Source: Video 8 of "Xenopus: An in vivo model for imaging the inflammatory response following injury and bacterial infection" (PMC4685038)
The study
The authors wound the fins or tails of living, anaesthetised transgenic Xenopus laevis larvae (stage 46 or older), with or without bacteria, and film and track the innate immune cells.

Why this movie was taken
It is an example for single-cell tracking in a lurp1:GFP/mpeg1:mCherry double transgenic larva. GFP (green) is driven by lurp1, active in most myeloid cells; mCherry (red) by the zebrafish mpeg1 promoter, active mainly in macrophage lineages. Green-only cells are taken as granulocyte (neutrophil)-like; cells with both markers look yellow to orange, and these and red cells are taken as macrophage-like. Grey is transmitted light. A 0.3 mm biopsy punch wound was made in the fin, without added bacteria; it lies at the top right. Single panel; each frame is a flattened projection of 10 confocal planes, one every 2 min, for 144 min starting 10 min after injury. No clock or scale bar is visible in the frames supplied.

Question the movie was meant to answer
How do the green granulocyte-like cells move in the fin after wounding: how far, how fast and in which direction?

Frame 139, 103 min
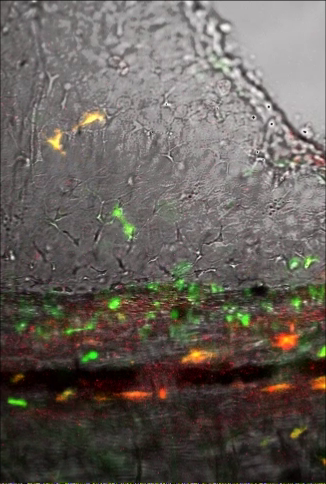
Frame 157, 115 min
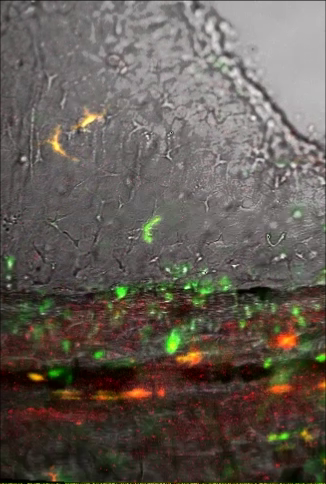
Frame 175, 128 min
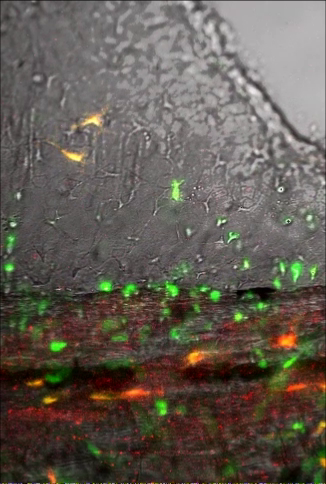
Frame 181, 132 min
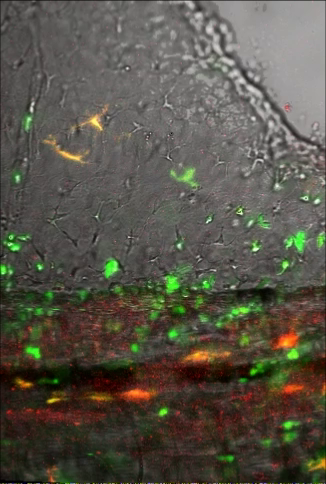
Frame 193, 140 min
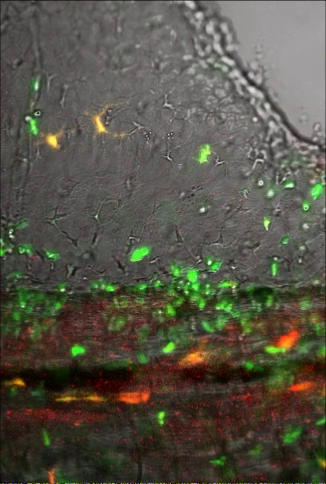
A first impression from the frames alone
Granulocyte-like cells surge abruptly and almost together along the whole fin base, after more than an hour of near scarcity. Seen: bright lurp1-only cells are present at the base at 10-18 min, are sparse from about 22 to 90 min, then crowd the boundary from about 94-96 min, both near and far from the cut. Later they also increase deep in the trunk. A purely local wound gradient should fill the wound side first. Inference: the near-simultaneous rise fits a change in the whole supply, such as granulocytes released into blood, flow slowing, or vessel walls becoming adhesive along their length. Recruitment would then have two steps: systemic or vascular loading, then directed exit. Focus drift adds to the later counts (115, 132 and 142 min), but the onset at 94-96 min comes while the fin stays equally sharp.

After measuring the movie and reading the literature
Immune cells crowd one tadpole's fin base, late
In one wounded tadpole, green immune cells were scarce along the base of the fin for over an hour, then filled most of its imaged length within about 10 minutes, but neither other movie that could be tested showed this, and the cause is unknown.

The tests that would identify the cause cannot be run here: there is no vessel marker, no fast flow imaging, and no unwounded larva imaged alike for hours. Of two other movies that can be tested, neither repeats the event. In Video 10 the vascular band is full at the first frame and then thins; in Video 14 the base is occupied throughout. The claim therefore concerns one larva.

What is seen in it is clear. Green granulocyte-like cells were visible along the fin base at 10-16 min and scarce from about 20 to 90 min. From about 91 to 103 min they appeared along most of the imaged length; the green area rose from 0.3-0.6% to about 5%, then 6%. Resident orange macrophage-like cells in the same strip kept their brightness and size, which argues against a gain or focus step. However, trunk noise rose around then and transmitted contrast drifted slowly. The movie holds 72 real time points, each shown three times.

Was it together? In five of six bins, yes: half-rise at 95-103 min at every threshold. The far-left bin is uncertain: half-rise at 99-109 min, first sustained rise at 109-129. The fourth bin, not the wound end, led. The claimed deep-trunk surge is not secure, because it tracks recording changes at 113-117 and 141 min.

A directed second step is not established. The far-right fin bin fills at 101-103 min, then empties; other bins, including the far-left one, fill at about 115-121 min, and fits do not support a gradient. One tracked cell entered the fin on the far left before the surge.

The best reading is blood-borne cells collecting in base vessels. Early streaks of fast-moving cells, later beading in a capillary, and rolling cells in Video 1 fit this. Release into blood, slower flow and sticky walls cannot be separated, and overlap between time points showed no switch to adhesion. Imaging light is a serious rival, though the authors place its effect after 2 h.

Fig. 2D shows the base going from nearly empty to crowded, without comment. Its labels differ from the supplied clock by about 40 min. The nearest known work, in zebrafish, describes tissue recruitment followed by blood-borne recruitment after severe damage, but only tissue migration after a mild fin cut. What remains new is near-synchronous filling of most of one tadpole's fin base.

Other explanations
1. Imaging light activates vessel wall or cells over the evenly lit field (about 20%). For: near-synchronous onset after about 80 min of scanning; the paper reports that repeated 488 nm light activates undirected migration, and Video 2's caption that circulating cells accumulate after UV exposure. Against: the paper puts the light effect only after 2 h (data not shown); mmc14 was scanned at the same interval without a surge. 2. Circulation slowed or recovered (anaesthesia, mounting, cut vessel), delivering or trapping cells (about 15%). For: cells beaded in a capillary; many at 10-16 min, then few. Against: the transmitted-light line-noise ratio in the base stays 2.3-3.0 from about 52 to 125 min with no step at onset, but this proxy was never validated on a known flow stop. 3. Depth drift reveals cells already there (about 15% for the onset; likely for much of the later trunk rise). For: slow drift of transmitted contrast, rising trunk red noise around onset, faint green patches along the base beforehand. Against: resident cells unchanged in brightness and size, new objects appear discretely. 4. Local gradient filling the base from the wound side: disfavoured because the fourth of six bins leads, not excluded because the far-left bin lags on several measures.

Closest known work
Nearest, PMC5470028 (passages read): zebrafish after severe tail damage; first responders cross tissue, later neutrophils travel by blood; circulating neutrophils absent without injury, still high at 3 h, dependent on Cxcl8b/Cxcr2. Same: tissue phase then blood-borne phase. Differs: fish, cells counted in flow, and mild damage (a fin cut) gives only tissue migration, which does not support a blood phase after a small fin wound. PMC7604347 (passages read): zebrafish, local then distal recruitment; circulating neutrophils at 2 and 6 h; cells crawl along the outer vessel wall. PMC4685038 (source, text read through the Discussion). Seen only as search extracts: PMC12916771 (rapid vessel response, seconds to minutes) and PMC7033733 (Xenopus myeloid cells in tail regeneration). Left as new: only the near-synchronous filling of most of a tadpole fin base, in one larva.

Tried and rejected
Low-threshold peak counting (10) was dominated by constant texture (36-60 peaks before onset) and could not time the rise. Line-noise ratio as flow proxy: no step, not validated. Overlap as a sign of a switch to adhesion: no increase. Two-line fits in the fin: wide intervals and an order opposite to graded exit, so an exit gradient is not claimed. Gain or focus step as the cause of onset: not supported by resident cells, not fully excluded because trunk noise rose. The static green patch is unusable after onset because new cells overlap it. The script failed for memory on mmc6, which has almost no base in view.

